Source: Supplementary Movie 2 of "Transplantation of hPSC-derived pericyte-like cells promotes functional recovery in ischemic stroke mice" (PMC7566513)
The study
The authors make pericyte-like cells from human pluripotent stem cells by way of cranial neural crest cells (hPSC-CNC PCs), compare them with primary human brain vascular pericytes (HBVPs) in culture, and test them in a mouse stroke model.

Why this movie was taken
It belongs to the in vitro cord formation assay; Movie 1 is the HBVP counterpart. hPSC-CNC PCs expressing the red fluorescent protein DsRed-Express2 (red) were co-seeded with human brain microvascular endothelial cells (HBMECs; no label is mentioned for this assay) at 1.5 × 10^4 and 3 × 10^4 cells per well on pre-solidified Matrigel, in endothelial medium with VEGF, at 37 °C. Single panel: grey transmitted-light image with red fluorescence overlaid. An automated live cell imager was used. The printed clock runs from 0:00 to 23:30, read as hours:minutes, about 10 min per frame (inferred from 142 frames). How long after seeding 0:00 falls is not stated. Scale bar 200 µm.

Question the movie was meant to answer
How do the cords and the red cells behave over time in this coculture?

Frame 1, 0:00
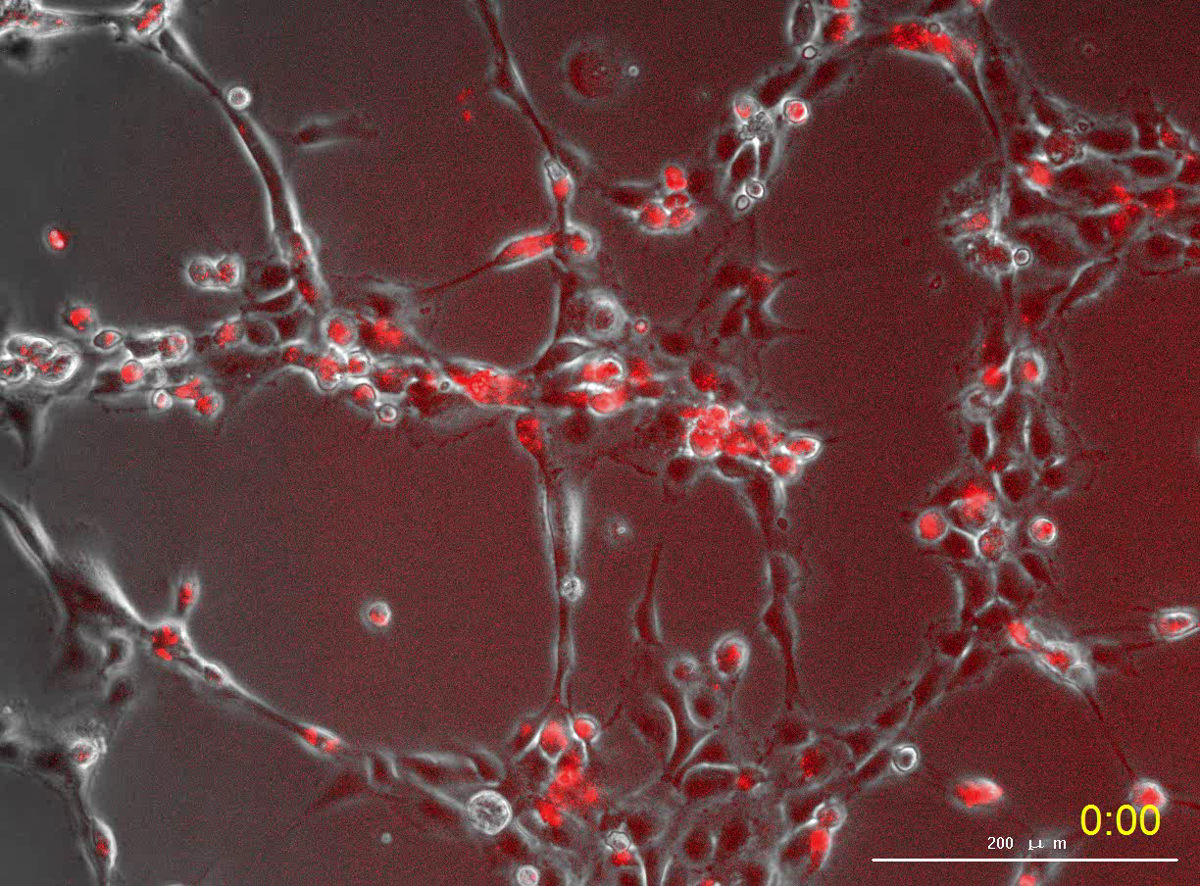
Two cell types are sorting themselves into a capillary-like network on Matrigel. Brain microvascular endothelial cells (HBMECs) supply most of the framework: on this laminin-rich gel, with VEGF, endothelial cells typically stop spreading, pull on the matrix and one another, and align into cords within hours. The pericyte-like cells, reported by DsRed, are outnumbered about two to one as seeded. In vivo, pericytes are drawn to endothelium by signals such as PDGF-BB and stabilise it through contact and shared basement membrane. The experiment asks whether the stem-cell-derived cells associate with the cords, and how long the network lasts.

Assembly is already well advanced at clock zero. Unlabelled, presumably endothelial, cells form cords around open polygonal meshes; some cords are single-file and drawn straight between junctions, suggesting tension, while others are several cells wide. Most DsRed cells already sit on cords, clustering at junctions and along the thick central cord, and only a few lie alone on bare gel. Many remain rounded, with a few elongated along a strand, so they are attached but probably not yet spread as mature pericytes would be. In the close-up, an unlabelled cell extends a thin process into an open mesh, so remodelling is probably continuing. Cord shape alone cannot show whether lumens exist.

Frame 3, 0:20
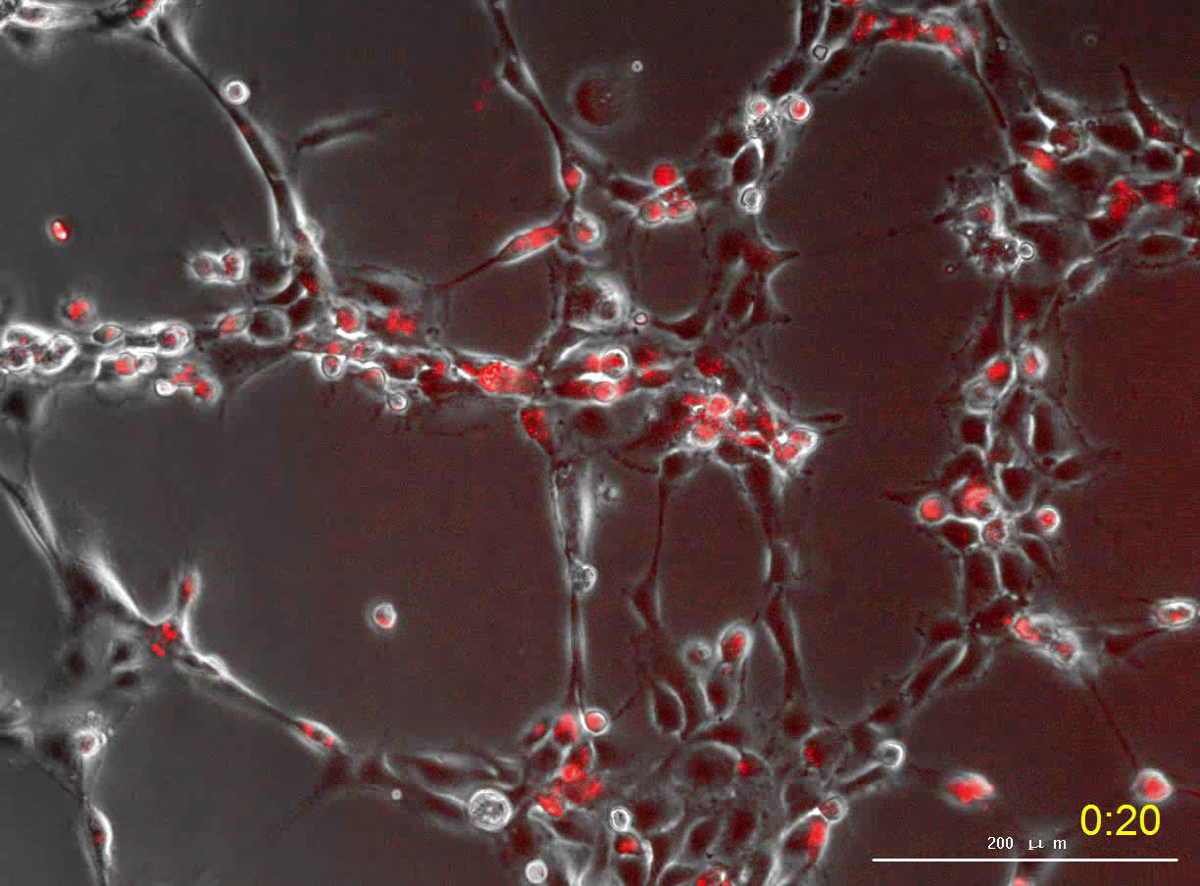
The network is still adding connections, and unlabelled, presumably endothelial cells are doing it. The cell whose thin process ended in the open mesh below the central cord at 0:00 is now joined to that cord by a continuous strand, closing a gap of roughly 30–40 µm and splitting one large mesh in two. Most of this happens by 0:10, as a cell on the cord's underside sends a process down to meet it. That pace fits actin-driven protrusion from both sides, probably followed by adhesion and traction that pull the strand straight; growth of a new cell is far too slow. Above the cord, unlabelled cells are also drawing together around a smaller opening, and a fine process at the cord's DsRed-rich end, already faintly visible at 0:00, becomes more distinct, though its owner is unclear.

The DsRed cells mostly hold their places on cords and junctions, and the isolated ones stay rounded and barely move. Background haze falls too, so dimmer DsRed cannot be read as lost expression.

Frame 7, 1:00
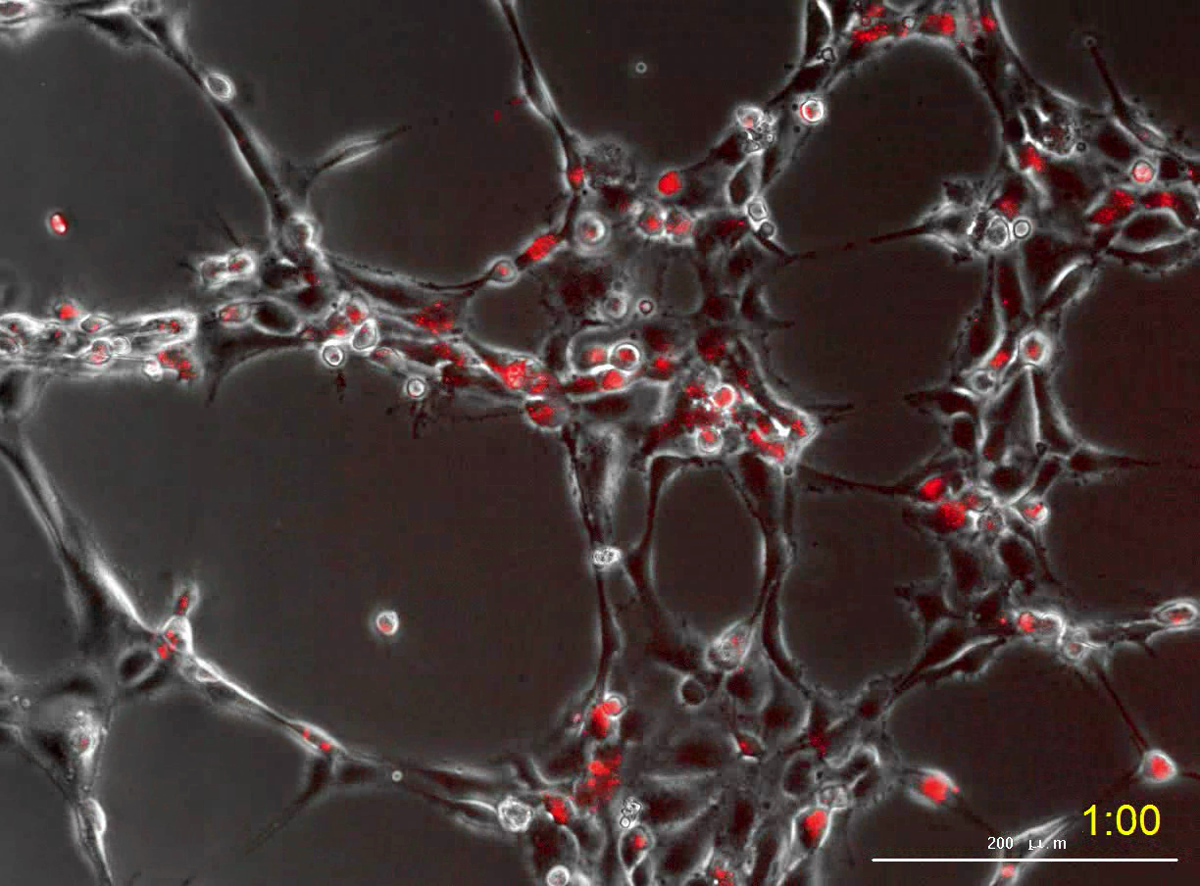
The network is still closing gaps, now by bridging separate cords. A thin process grows from the right-hand cord's DsRed-bearing cluster toward the DsRed-rich end of the central cord and joins it by 0:40, spanning roughly 80 µm in about 20 minutes. Whether a pericyte-like or an endothelial cell owns it is unclear, because such thin processes show little DsRed. Higher up, fine processes from both sides have all but met across the gap by 1:00. The strands flanking the mesh below the central cord smooth into an oval, while the left one angles into its neighbouring strand, as expected if contractile cells pull on shared contacts.

Isolated DsRed cells are not all static: one near the lower network has moved about 20 µm toward it, and another, linked to a junction by a thin process, is drawn slightly inward. Traction or active migration could do this. One DsRed cell at the oval's lower rim dims sharply while its neighbours stay bright, too fast for normal protein turnover; leakage or a focus shift is more likely.

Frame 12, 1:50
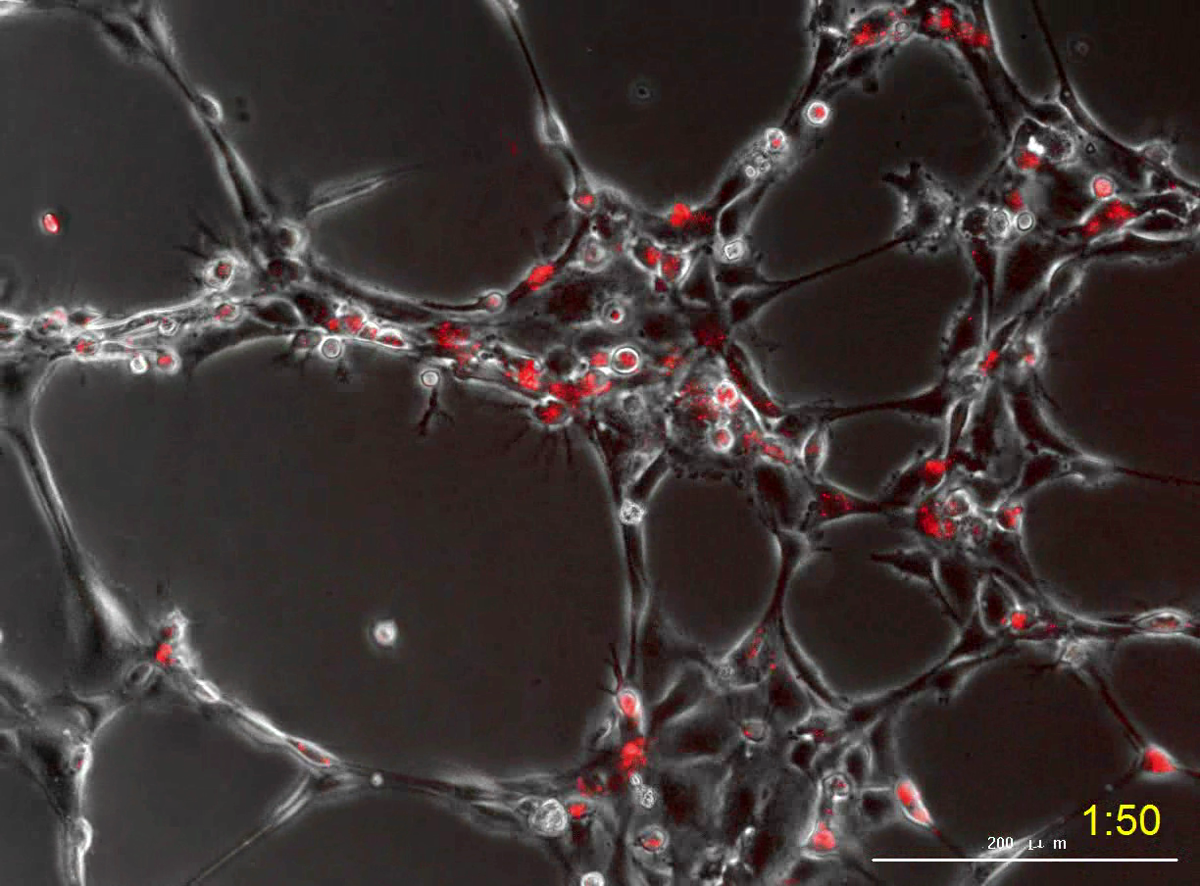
The network is consolidating: thin bridges become load-bearing cords and small gaps close. Between the central and right-hand cords, processes facing each other across a gap at 1:00 meet by about 1:20, then straighten and thicken, enclosing a small new mesh with the older bridge below. Beneath the central cord, two converging strands zip together and their fork shifts roughly 30 µm toward the cord, while a small opening above the cord fills. Adhesion plus actomyosin traction probably drives both, shortening the network and merging neighbouring cords.

DsRed cells also take part. From about 1:30, a dim one leaves the cord's tip and moves some 20 µm along the older bridge by 1:50, broadening it. This suggests pericyte-like cells can use an existing strand as a track, though being pulled along is possible, and who built the bridge remains unresolved. The rounded DsRed cell beside the lower network elongates and comes to lie along a strand, consistent with contact-guided spreading. Isolated cells on bare gel stay rounded.

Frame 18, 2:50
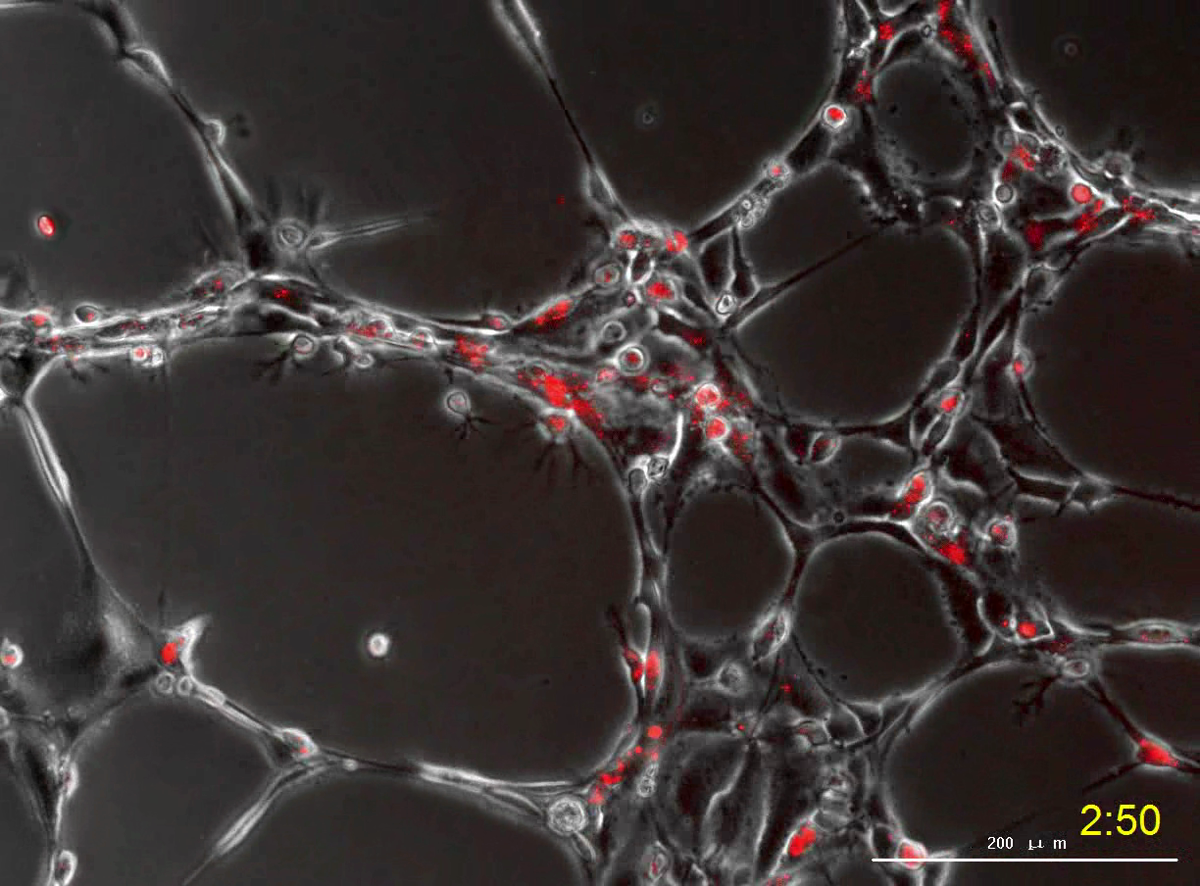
The network keeps partitioning its open spaces while shortening its existing strands, and a cell division now adds to it. A spread, unlabelled, presumably endothelial cell near the upper-right junction pushes a process upward around 2:20 to 2:30 and by 2:40 joins the diagonal cord, enclosing a small round mesh. Its ruffled edge suggests actin-driven exploration, and its older thin tether to the central cord persists. Further down the right-hand cord, an unlabelled cell rounds up by 2:30, becomes an equal pair at 2:40 and flattens along the cord from 2:50: convincing mitosis with respreading daughters.

Beneath the central cord, a rounded, granular, unlabelled cell riding the merged strand shifts about 30 µm toward the cord, mostly between 2:20 and 2:30. Such a burst suggests contractile recoil or release of an adhesion rather than steady crawling. The neighbouring meshes become rounder, as expected when tension evens out around their rims.

The dim DsRed cell continues along its bridge, travelling roughly 40 µm more to join the DsRed cluster on the right-hand cord. This strengthens the idea of the strand as a track, though towing remains possible. The bridge stays thick after it leaves, so other cells must contribute to it.

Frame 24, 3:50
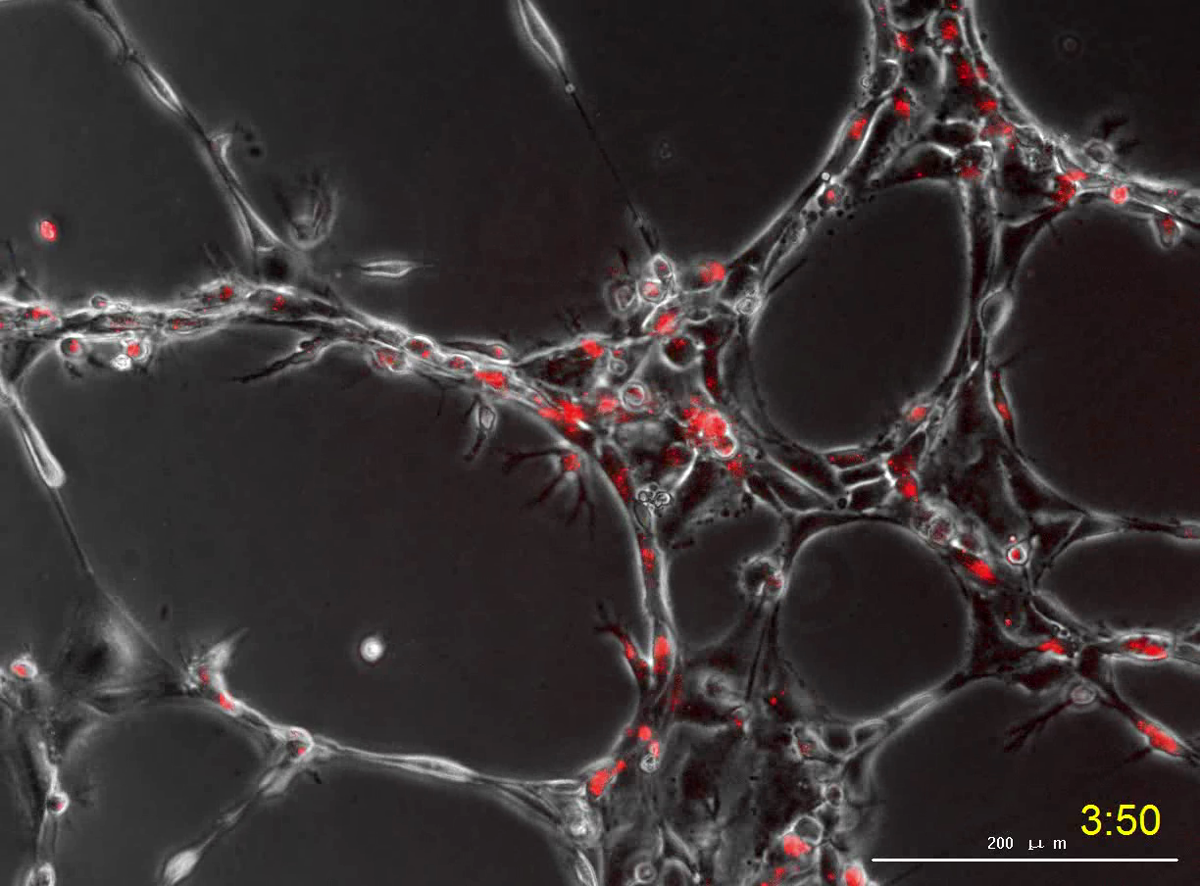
The network now shifts from partitioning its spaces to merging them: small meshes close, larger ones survive. The round mesh enclosed around 2:40 shrinks and fills by about 3:20 to 3:30, leaving a broad cell-packed junction with several DsRed cells. The old thin tether then swings toward the diagonal cord and becomes indistinguishable from it by 3:50, leaving one smooth oval. The small gap between the central and right-hand cords narrows into a ladder-like double strand. Spreading cells and actomyosin traction probably zip these contacts shut, so early bridges can be temporary.

Pericyte-like cells are settling in: a rounded DsRed cell on the diagonal cord loses its bright rim and elongates along it, consistent with spreading. Another, beneath the central cord, extends branched, root-like processes into the open mesh, so this cell explores actively rather than being merely carried. By contrast, the granular unlabelled cell below the central cord is reduced by 3:50 to a cluster of refractile beads, probably fragmentation of a dying cell.

Some long outer strands thin to threads as their cell bodies shorten toward one end, perhaps because tension is high and few cells share it.

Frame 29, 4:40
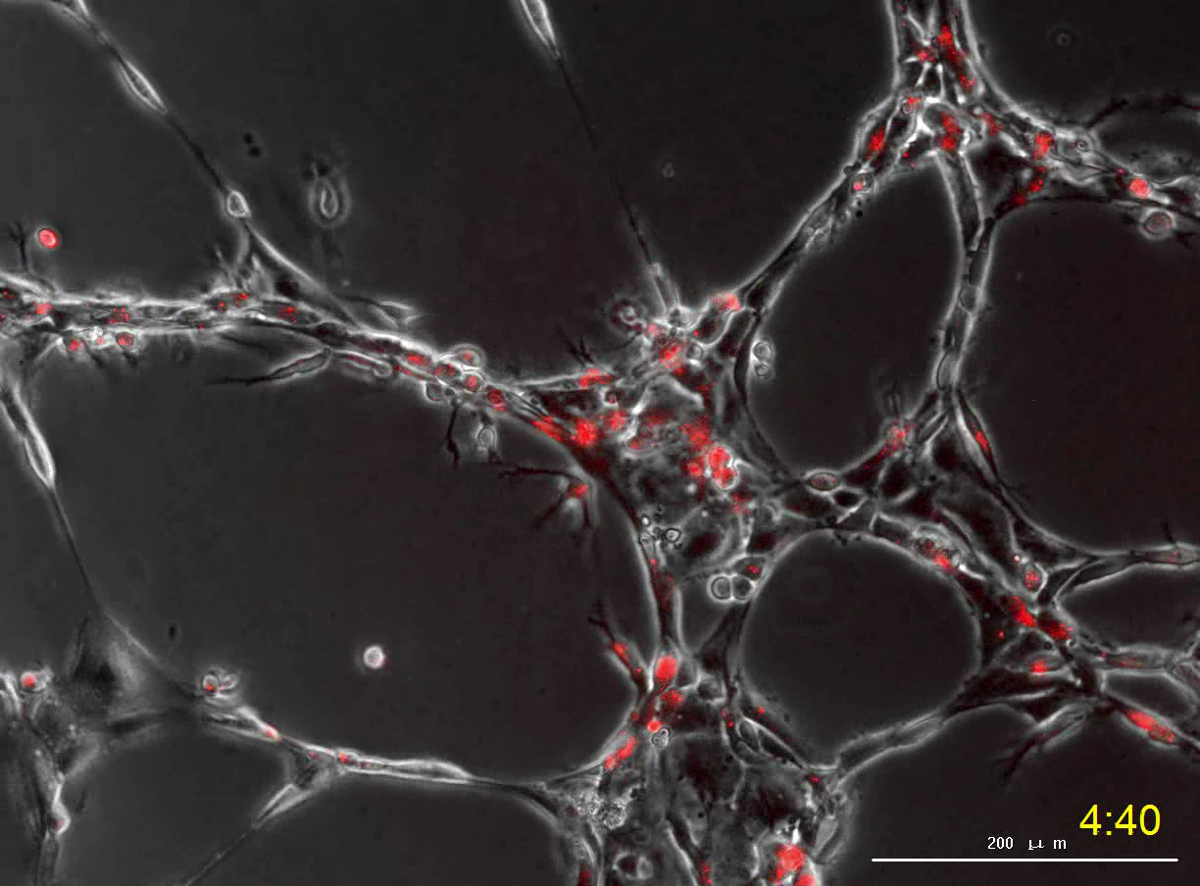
The network keeps compacting, and cells dividing within it probably add to it. On the oval mesh's far strand, an unlabelled, presumably endothelial spindle cell rounds up by 4:10, becomes a bright pair by 4:20 and flattens into two elongated cells spaced along the strand. That timing and outcome fit mitosis, with the daughters respreading along the cord. Below the central cord, a rounded unlabelled cell on the strand beside the large round mesh is a bright sphere at 4:20 and an equal doublet by 4:30, probably another division.

Meanwhile, the central cell sheet advances into the small mesh beneath it, and the paired strands beside the oval zip into one. A free unlabelled spindle cell above the central cord drifts in and joins it by 4:40.

DsRed cells converge on the right-hand junction. Two on the right-hand cord move toward it by roughly 50 µm, one mostly before 4:10, further than the adjoining mesh rim. From the branch beyond, another enters the junction the opposite way, by about 55 µm after 4:10. Opposed movements on connected cords favour migration over simple towing. The branched DsRed cell keeps probing the gel.

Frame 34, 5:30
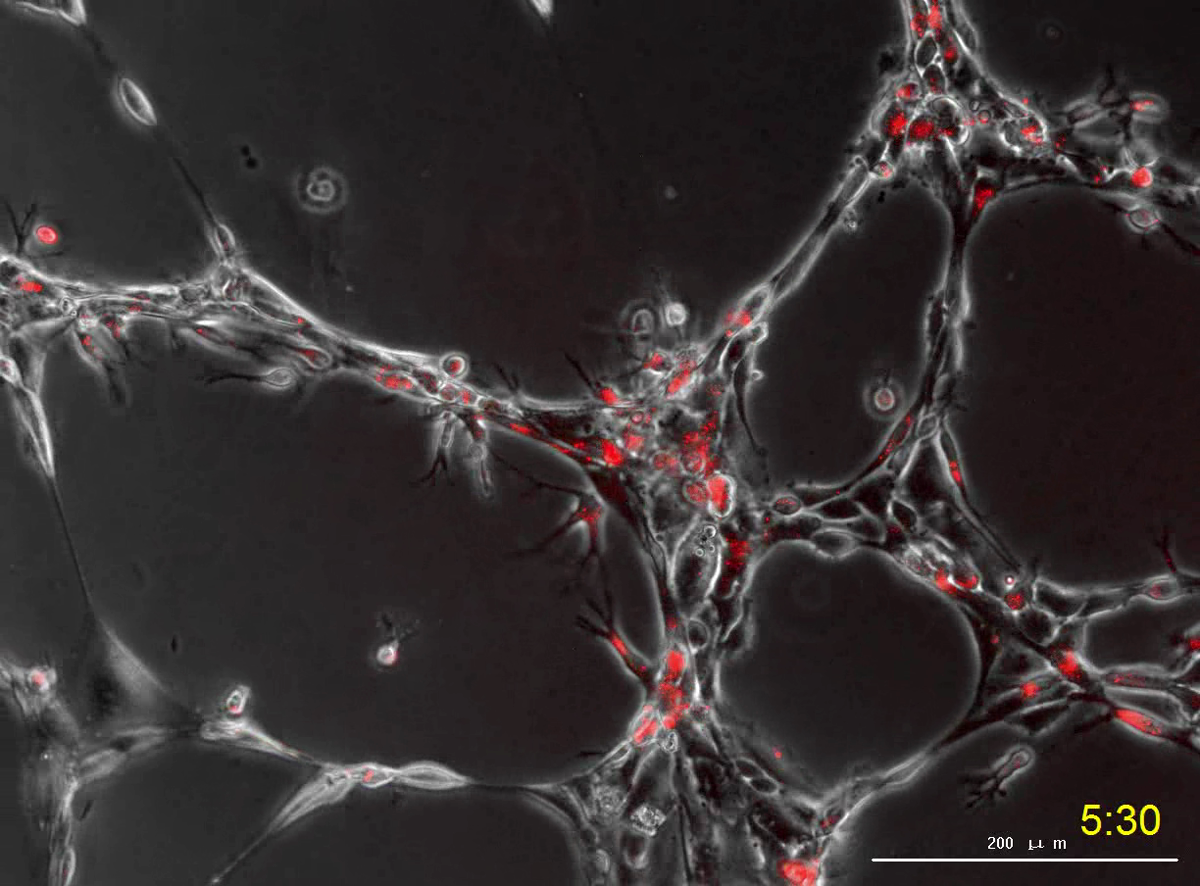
The network is compacting around its thick nodes. Beneath the central cord, the narrow mesh between the two strands closes by 5:30 as cells spread into a broad column joining the central sheet to the lower cluster. The doublet there flattens into the column by about 5:00, which supports the division reading. By 5:20, DsRed cells extend down the column's edge, so pericyte-like cells also occupy the consolidated cord.

Poorly supported links are failing. The long thread above the central cord fades as the cell at its lower end shortens and rounds against the cord, and the cell at its far end recedes, probably after tension overcame adhesion.

Recruitment isn't one-way. Below the right-hand cord, a cell with root-like processes and little or no DsRed moves roughly 30 µm into open gel. On the upper oval's rim, a process-bearing DsRed cell leaves the cord between 5:10 and 5:20, moving about 25 µm into the mesh behind its own processes and rounding there, while a fainter DsRed cell stays elongated on the rim. Its processes point into the gel beforehand, which favours active exit over simple detachment. A long-rounded isolated cell with faint DsRed sprouts short processes by 5:30, so such cells can still spread.

